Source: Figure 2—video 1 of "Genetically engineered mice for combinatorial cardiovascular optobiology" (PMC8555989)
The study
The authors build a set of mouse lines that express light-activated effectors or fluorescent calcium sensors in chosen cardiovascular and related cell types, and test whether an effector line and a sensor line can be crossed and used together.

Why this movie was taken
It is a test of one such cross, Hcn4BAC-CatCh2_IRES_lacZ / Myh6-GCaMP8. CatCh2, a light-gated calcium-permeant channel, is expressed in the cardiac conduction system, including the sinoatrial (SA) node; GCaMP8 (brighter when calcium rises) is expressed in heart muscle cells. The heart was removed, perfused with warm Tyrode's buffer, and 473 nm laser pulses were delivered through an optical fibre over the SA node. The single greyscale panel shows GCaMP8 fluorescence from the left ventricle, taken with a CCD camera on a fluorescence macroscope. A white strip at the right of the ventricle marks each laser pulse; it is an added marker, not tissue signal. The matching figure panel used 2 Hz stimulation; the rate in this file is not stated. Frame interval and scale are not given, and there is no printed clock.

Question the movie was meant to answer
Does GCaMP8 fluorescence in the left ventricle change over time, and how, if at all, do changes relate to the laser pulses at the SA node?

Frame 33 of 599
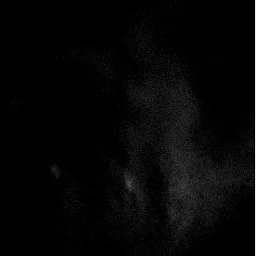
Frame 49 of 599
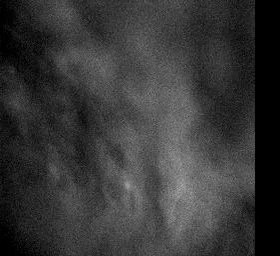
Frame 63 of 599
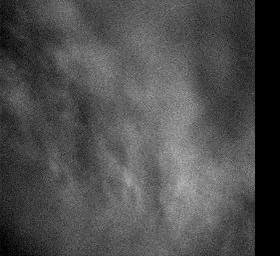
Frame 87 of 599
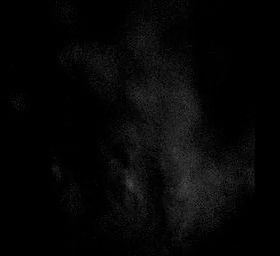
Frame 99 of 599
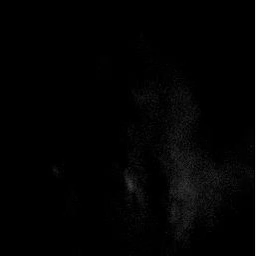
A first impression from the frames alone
Beats approach a fixed phase gradually, as if light nudges a running pacemaker rather than triggering each beat afresh. Seen in frames: marker onsets fall at 27, 90, 156, 219, 282 and 348, and later ones keep the same 63/66 alternation, which fits a constant period near 64 frames sampled in three-frame images. Against a regular 64-frame train, the noted peaks (55, 123, 189, 255, 320, 383) lag by about 28, 32, 34, 36, 37 and 36 frames. The lag approaches a plateau, with the gap roughly halving per beat. Inference: direct capture with a fixed latency should lock at the first beat, and an unaffected rhythm should keep drifting. An intermediate, converging response is what 1:1 phase locking of an oscillator predicts: each CatCh2 depolarisation advances the next node discharge by an amount that depends on its phase. It would also explain the long latency. Adaptation of node-to-atrium or AV conduction is the main alternative. Steps are one or two frames against a three-frame image, so the trend is more secure than its exact form.

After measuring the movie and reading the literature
Heart drifts into step, then slips and recovers
Over the first four light pulses each ventricular beat falls a little later after its pulse until the delay settles, but a later early beat is corrected within a single beat, so gradual nudging of the pacemaker is not established and occasional capture of a natural rhythm of similar speed fits somewhat better.

Does light on the sinus node ease the heart into step, or start each beat? The deciding tests, an atrial record and single pulses at scanned phases, cannot be run on these files. The driven or natural origin of any beat is therefore untested.

What is seen holds up. One regular pulse train fits 9 of 9 markers, and light leaks into the tissue image at each. Timed below the image interval, delays are 156, 190, 211, 225, 224 and 226 ms for pulses 1 to 6, with a shared offset unknown. The distance to the plateau roughly halves per beat, once, in one heart.

The proposed meaning is less secure. Beat 7 comes 47 ms early and beat 8 is back within 2 ms, where the halving rule predicts 22 ms still missing. In Figure 2H, apparently the same field at another time, delays fall to about 100 ms and return to about 210 ms in one beat, then hold for four beats (digitised by eye). So 2 of 2 slips recover abruptly, while 1 of 1 opening approach is gradual. In the living mouse, the first pulse of a 4 Hz train advances the atrial wave at once. The long delay needs no oscillator, because stimulated ECG beats take about 190 ms from pulse to R wave.

Several results weaken my own preference. With light on non-expressing ventricle, native beats drift against the pulses and then jump by about 85 ms, without settling. Abrupt jumps alone do not show capture. Shuffling this movie's intervals reproduces the tight delays in 5% of orders, and a very regular free rhythm near 500 ms does so in 40% of runs. The shrinking steps occur in at most 18% of takeover simulations. A single gradual map with about 15 ms of noise is not excluded.

On balance I infer intermittent capture, about 0.5: a natural rhythm of nearly the laser's period, 516 ms just before beat 1, pre-empts the pulse until it drifts late enough for the driven beat to win. Changing conduction after pacing begins and an unaffected rhythm stand at about 0.15 each, gradual phase locking at 0.12.

The paper reports coupling, plots uneven delays without comment, and excludes out-of-window beats from its ECG analysis. The nearest study opened, on human cardiomyocyte spheroids, measures light-driven phase responses directly. The practical point is narrow: in this heart at an apparent 2 Hz, equal counts of pulses and beats do not show that each beat was driven.

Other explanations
Gradual phase locking (the reader's), about 0.12. For: 3 of 3 first steps shrink, ratios 0.51, 0.39. Against: the factor fitted to beats 1-4 (0.47) predicts -22 ms at beat 8, observed -2; Fig 2H returns abruptly; the first pulse captures in vivo. Not excluded: one linear map fitted to all transitions except the early beat (factor 0.36) leaves residuals up to 15 ms, smaller than the 47 ms early beat itself. The long delay needs no oscillator: stimulated ECG beats have pulse onset to R about 190 ms (Fig 2D). 
Slow change in node-exit or AV delay after pacing starts, about 0.15. For: at the 4 Hz onset pulse-to-P is about 82, 99, 133, 137 ms and PR about 80, 89, 90 ms, mostly before the atrium. Against: that train is much faster than native and its lag moves away from the steady value; whether this movie contains the start of the train is unknown. 
Unaffected rhythm drifting past the pulses, about 0.15. For: 516 ms before beat 1, mean interval near 509 ms, drift and jump in the off-target control, and marginal permutation tests. Against: settled lag before and after the slip. 
Timing artefact, about 0.03: regular train, light leak and agreeing landmarks speak against it. 
Imaging light on CatCh2 in ventricular conduction tissue could cause early beats: untested. The usual spatial order of beat 7 gives no sign of a new ventricular origin at this frame rate.

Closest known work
Nearest opened: PMC12900431 (read in passages): optogenetic phase response curves and entrainment patterns in human stem-cell cardiomyocyte spheroids. Same: a spontaneous cardiac rhythm driven by periodic light, with locking and skipped patterns. Different: isolated spheroids, phase-scanned, light-sensitive partner cells; here a whole mouse heart, untested phase. What is left as new is only one uncommented lag series with a slip. 
PMC8555989 (opened): the source; plots a comparable segment. 
PMC6698704 (read in passages): optical pacing of mouse sinoatrial preparations by Pnmt-derived cells, at cycle lengths well below native; no approach-to-lock series in the passages read. 
PMC7641277 and PMC3923067 (search abstracts only): sinus-node entrainment and cycle-length restitution, without light pacing in the text shown.

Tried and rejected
Three-frame quantisation: rejected; upstroke, peak and decay fits agree. Irregular laser: rejected; one period fits 9 of 9 onsets. Changed spatial order at early beat 7: none seen. Fig 2H as the same segment: rejected; intervals differ. Constant-period (516 ms) takeover: 0 of 20,000 runs gave the pattern. One-step return as decisive proof of capture: withdrawn, since the off-target control also jumps. Statistical proof of capture inside this movie: attempted, marginal. Other movies: fig2-video2 has one peak in 75 frames; fig4-video1 has regular beats without pulses.

